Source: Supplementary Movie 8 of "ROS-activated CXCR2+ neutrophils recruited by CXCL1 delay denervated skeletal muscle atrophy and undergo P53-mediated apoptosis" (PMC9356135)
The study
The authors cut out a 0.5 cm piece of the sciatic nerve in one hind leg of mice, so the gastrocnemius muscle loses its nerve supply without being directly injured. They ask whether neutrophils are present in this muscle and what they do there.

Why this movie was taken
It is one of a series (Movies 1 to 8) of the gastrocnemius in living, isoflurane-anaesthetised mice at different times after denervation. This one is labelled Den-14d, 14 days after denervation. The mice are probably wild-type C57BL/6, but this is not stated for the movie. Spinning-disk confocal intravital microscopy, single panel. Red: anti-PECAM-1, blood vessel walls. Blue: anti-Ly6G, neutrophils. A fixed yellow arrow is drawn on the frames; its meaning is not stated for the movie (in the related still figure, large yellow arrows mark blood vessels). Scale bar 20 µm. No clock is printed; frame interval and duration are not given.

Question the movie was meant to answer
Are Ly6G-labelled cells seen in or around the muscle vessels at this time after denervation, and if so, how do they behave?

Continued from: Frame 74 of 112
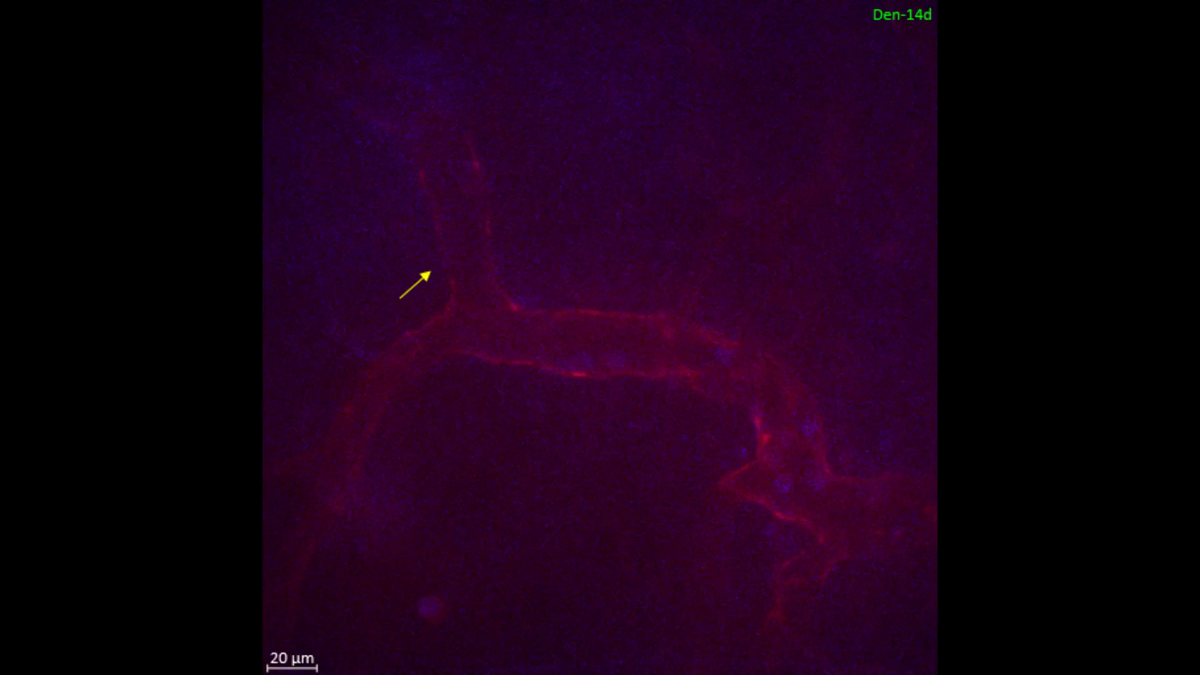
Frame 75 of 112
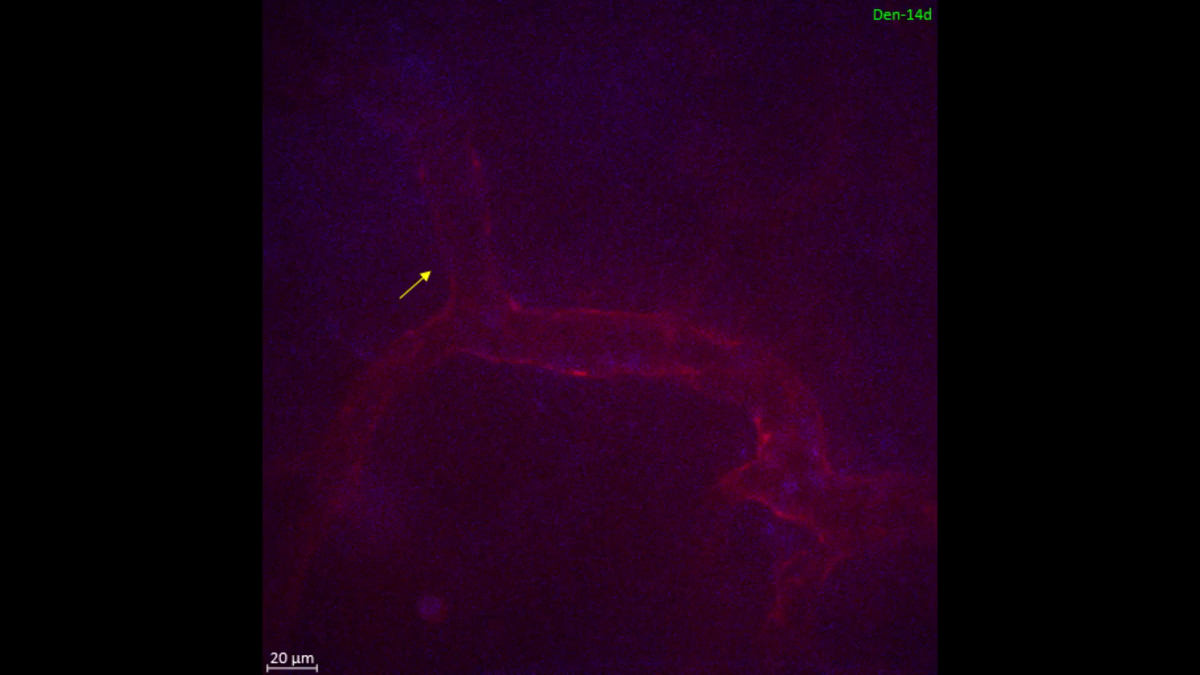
Neutrophils continue along the middle segment toward the bend at similar, slow rates, and another may be entering behind them. Faint Ly6G signal of about cell size now lies in the lumen at the confluence, where none was distinct one frame earlier. It needs to persist or move on to count as an arrival. Weak signal in the unarrowed branch one frame earlier makes that branch a possible source. Two bodies near the segment's inner wall seem to have advanced about 7–10 µm, if they are the same pair, and a third has become distinct behind them. The leading body near the start of the bend is weaker but still present, about 8 µm farther on.

After their long steps through the confluence, cells at different points of the segment now cover similar short distances. That fits slowing by wall contacts, probably selectin-dependent slow rolling, though slower flow could do the same. The junction cell shifts only about 2–3 µm and the outer-wall signal lies nearer the junction, so retention there remains partial and reversible. No cell is distinct along the arrowed branch, the tissue body stays put, and no cell crosses the endothelium.

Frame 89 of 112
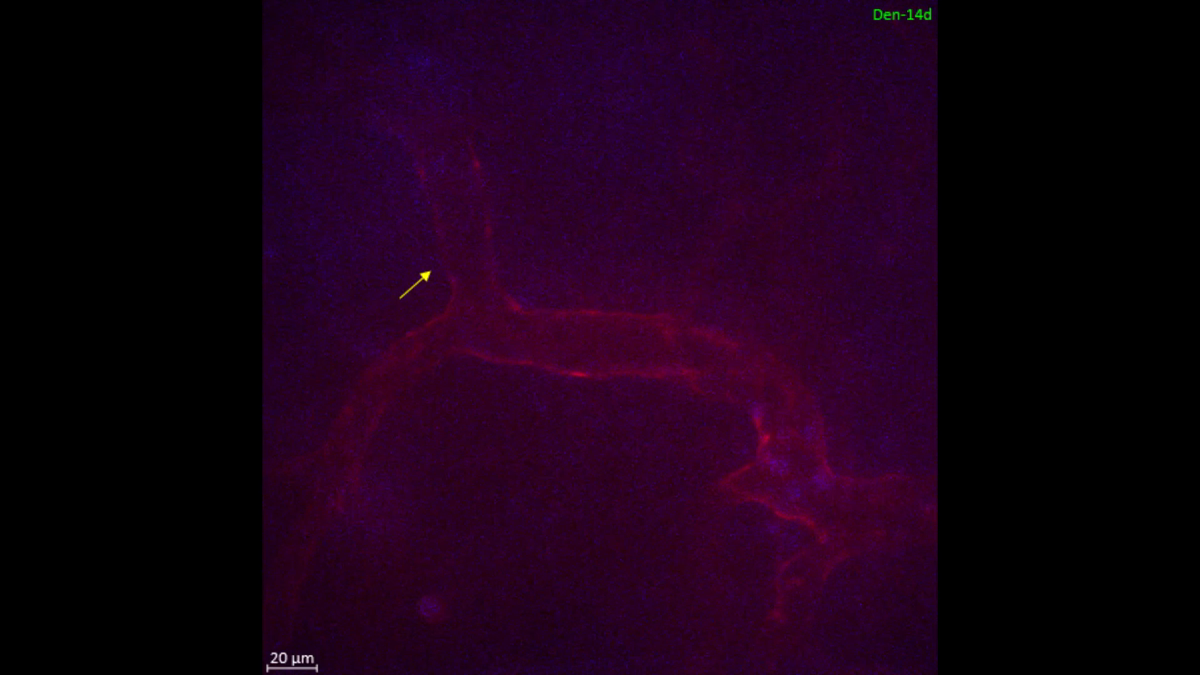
The pulse of neutrophils has drained from the middle segment, while several cells remain around the bend and junction, so this stretch slows them selectively. The body seen at the confluence did move on, covering about 40 and then 23 µm along the segment, which confirms it as an arrival. The cell that led the pulse appears to creep into the bend and becomes a bright body at its inner wall. It takes a step of about 14 µm, then about 8 µm over the next two steps, then only a few micrometres more, whereas the cell nearer the outer wall keeps creeping about 3 µm at a time. Free flow would not be expected to give this shrinking travel. It fits slow rolling giving way to crawling or firmer adhesion, probably as integrins engage, although locally slow flow could contribute.

With a body in the junction and others upstream in the bend, the result is a cluster of four or five cells, but earlier turnover argues against calling it lasting accumulation. Meanwhile another Ly6G-positive body enters the arrowed branch from its upstream end and creeps about 35 µm, so this branch is again in use. No cell crosses the endothelium, and the tissue body stays put.

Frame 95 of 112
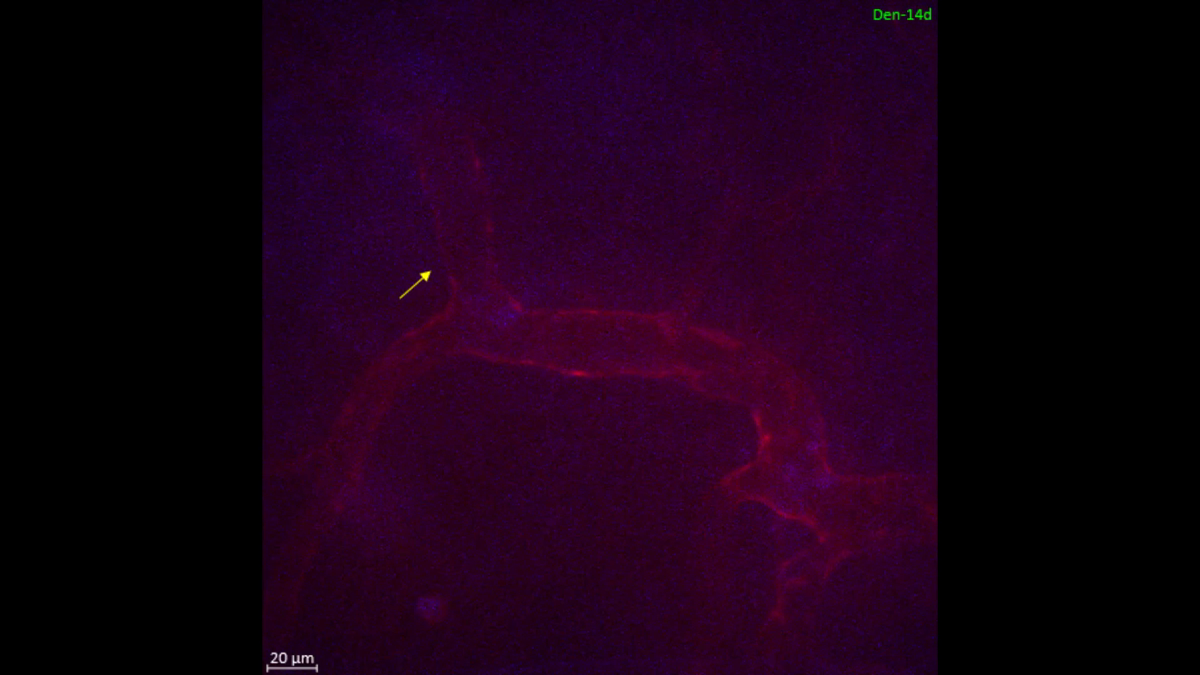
The venule keeps receiving neutrophils from upstream while its cluster at the bend and junction thins, so the earlier crowding was again temporary. The faint Ly6G-positive cell in the arrowed branch speeds up, stepping about 18 µm early in the interval, dims for a moment, and is near the arrow shortly before the end. At the same time, weak signal lies in the unarrowed branch close to the confluence. In the final frame a clear body with a fainter companion lies at the confluence, beside the outer wall. The simplest reading is that each branch delivers one cell, though the two tracks meet too closely to assign them. Steps of this size suggest rolling or slow flow rather than crawling, and the change from creeping to running within one branch suggests a cell whose grip on the endothelium gave way.

Downstream, the inner-wall signal upstream in the bend fades and about three bodies remain. The outer-wall cell shifts about 6 µm toward the junction, and another nearby shifts similarly, consistent with slow crawling, probably through reversible integrin contacts. Firmer adhesion therefore remains unproven. The tissue body stays put, and no cell crosses the endothelium.

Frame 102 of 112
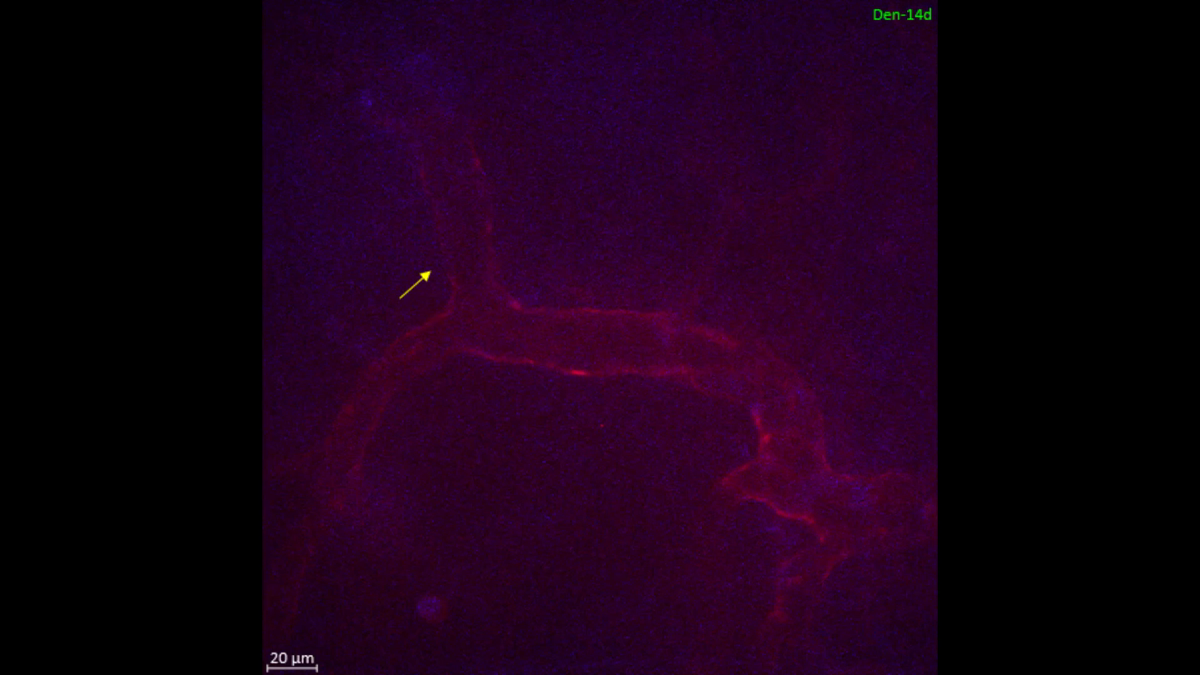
The venule is clearing neutrophils downstream while a few more still arrive, so the cluster at the junction is again giving way to turnover. The Ly6G-positive body at the confluence is replaced by two in the middle segment, roughly 15 and 35 µm farther on; one then appears by the outer wall at the start of the bend. If these are successive positions of the same cells, their long steps suit rolling or slow flow.

At the junction, up to four bodies slow or pause, then separate. By the end, Ly6G signal lies in the side-branch mouth, about 10 µm beyond the last junction position, with a fainter patch farther along. This supports the side branch as an outlet and suggests reversible adhesion, though exact tracks are uncertain.

A compact body persists through most of the interval beyond the visible upstream end of the arrowed branch and creeps about 16 µm toward it, so it is probably the next cell to enter. The tissue body and the specks outside the wall give no sign of emigration.

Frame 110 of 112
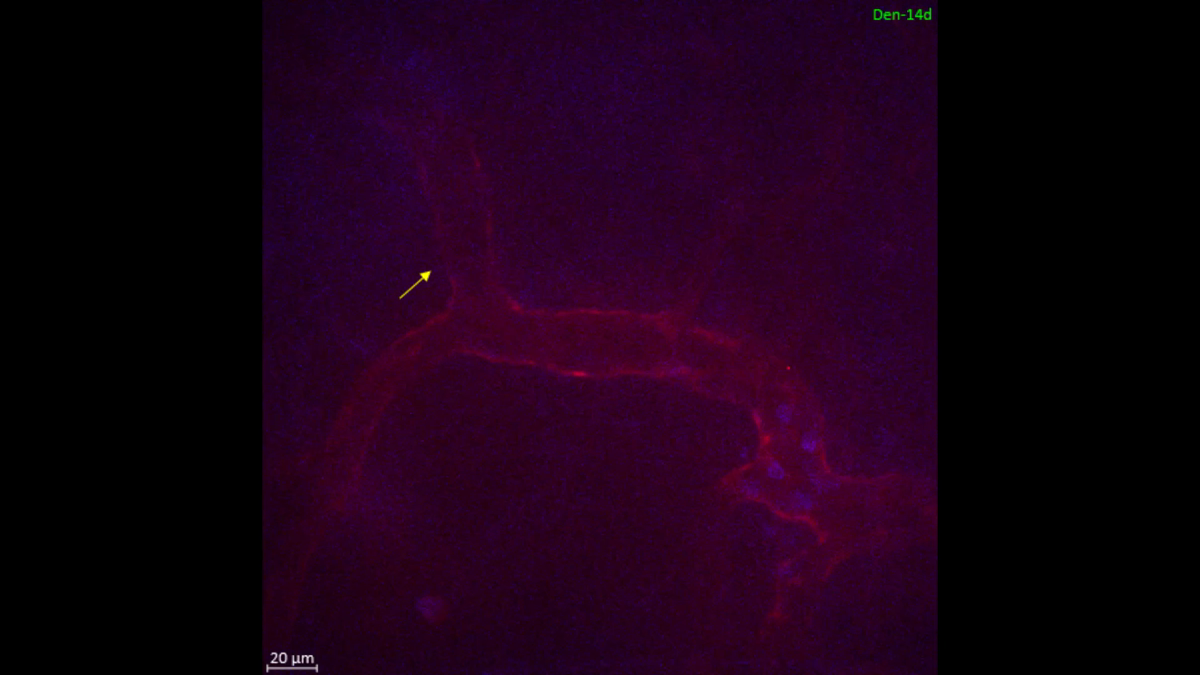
Neutrophils are gathering at the bend and junction again, so the clearance I described was only a lull between arrivals. At least five distinct Ly6G-positive bodies now lie there, about as many as in the earlier pulse but more tightly clustered. Two enter the bend early: the inner-side cell advances roughly 11, 6 and then 3 µm over successive, unequal intervals, while the outer-wall cell creeps only about 2–5 µm each time. Such short travel suits reversible, probably integrin-dependent adhesion or slow crawling, and locally slow flow could contribute. Others become distinct late, though some may be coming into focus. The cell in the side-branch mouth drifts outward and is gone, and a faint body creeping by the middle segment's inner wall may be the next arrival.

The compact body upstream of the arrowed branch enters it, taking two late steps of about 8 and 15 µm, and is fainter but still distinct. A second faint body creeps down the same branch toward the arrow, so this branch is delivering slow cells of its own. The tissue body has not moved, and no cell visibly crosses the endothelium.

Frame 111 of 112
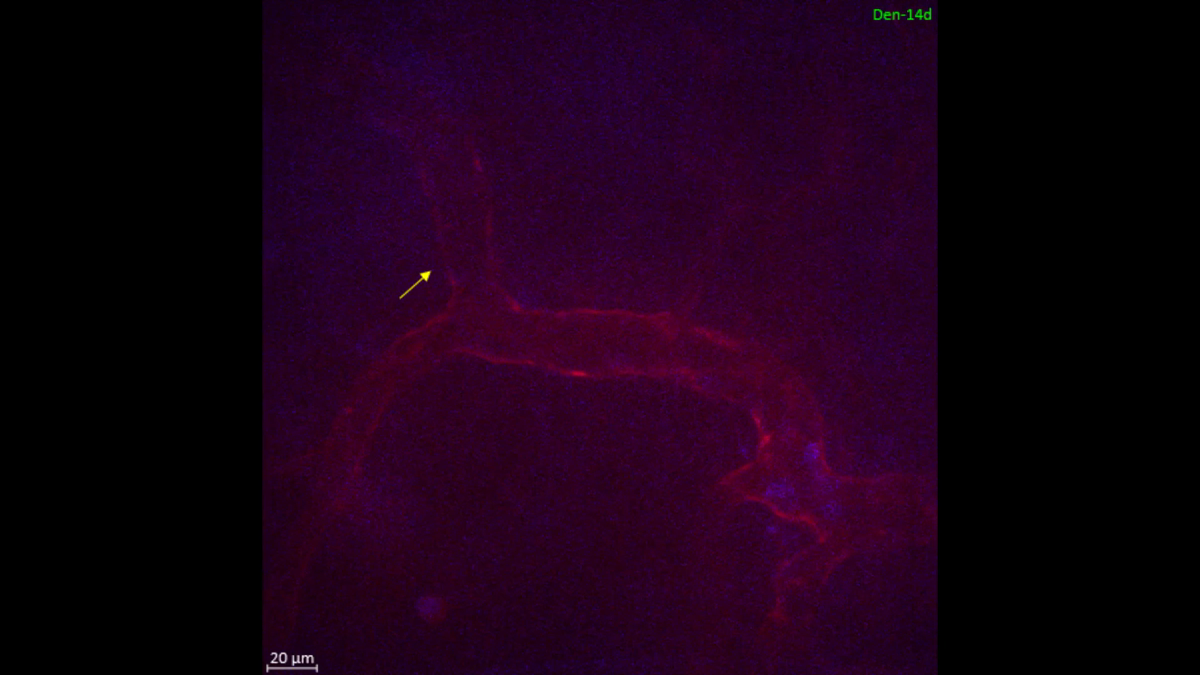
The neutrophil cluster at the bend and junction shifts downstream within one frame interval, so this gathering too looks like slowed passage rather than lasting arrest. The Ly6G-positive cell by the outer wall advances only about 3–4 µm and stays beside the endothelium, consistent with slow crawling or reversible, probably integrin-dependent adhesion. Within the junction, one body now lies about 11 µm farther toward the outlet. Another signal, broader than before, lies about 8 µm beyond the earlier inner-side cell; it could be that cell stretching or two neighbours overlapping, since the body beside it is no longer separate.

The upstream bend cell has faded almost to background near its old place, so it may have left focus or moved on. The faint inner-wall signal in the middle segment appears roughly 13 µm nearer the bend, supporting a possible further arrival.

Both faint bodies in the arrowed branch remain, one near its upstream end and one by the arrow, with the first only about 3 µm farther on. The speck below the junction wall is not evidence of emigration, as no crossing led to it. The tissue body remains in place.

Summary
Neutrophils use this vessel, probably a venule, as a route with a local slow zone. Two upstream branches join into a middle segment that curves into a junction with a side branch, and every Ly6G-positive cell that can be followed over a distance travels that way. Both branches deliver cells: faint bodies can be traced down the arrowed branch between about frames 11 and 26 and again between 80 and 95, and others enter from the unarrowed branch near frames 31–34 and 65–68. In the middle segment many move in steps of about 15–40 µm, suggesting rolling or slow flow. At the bend and junction they creep a few micrometres at a time or pause, consistent with reversible, probably integrin-dependent adhesion, and several then leave along the side branch. Slow and fast movement coexist through most of the movie. Numbers fluctuate: about six bodies between middle segment and junction by frame 74, four or five at the bend and junction by frame 89, fewer by frames 95 to 102, at least five by frame 110. The PECAM-1-marked walls stayed continuous, and no cell was seen crossing them. The frame interval is unknown and about one file frame in three repeats its neighbour, so speeds and dwell times cannot be given.

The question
Yes, Ly6G-labelled cells are present at 14 days, mostly within the vessel outline. They roll or drift down the branches, slow, creep or pause at the bend and junction, then leave, with somewhat more there late in the movie. Frames 10 to 28 show creeping beside a held cell and passage down the arrowed branch; 43, 55, 74 and 95 to 102 show transit; 89 and 110 show clustering, which shifts downstream at 111. The movie answers presence clearly and behaviour partly, because weak signals leave some identities uncertain and a single optical plane may not separate luminal cells from those on the wall. A solitary tissue body stayed put throughout, but its identity is unproven. Emigration was not seen, and without an innervated control here, denervation cannot be named the cause.

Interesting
First, cells run through the middle segment but slow at the bend and junction. Low shear there, or endothelium locally richer in adhesion molecules, could explain this. In inflamed muscle venules, firm adhesion relies on LFA-1 and crawling on Mac-1 with ICAM-1, and such crawling need not follow the flow [PMC3603207]. Here net travel is always toward the outlet, so slow rolling or flow-aided creeping is a real alternative to crawling. I am confident of the pattern, not the cause. Flow tracers with ICAM-1 and P-selectin labelling, then integrin blockade, would test it.

Second, arrivals fluctuate, and late clusters are larger than at the start. This could mean changing flow, upstream release of cells, chance, or recruitment growing during imaging, perhaps from surgical exposure. Confidence is low to moderate. Longer timed recordings in denervated, sham and contralateral muscle would help.

Third, the solitary tissue body and the specks just outside the bend and junction walls persist while luminal cells turn over. They could be settled neutrophils, macrophages, autofluorescent material or debris. I am confident they persist, but not what they are. Unstained and isotype controls, a neutrophil reporter with macrophage markers, and z-stacks would distinguish these.

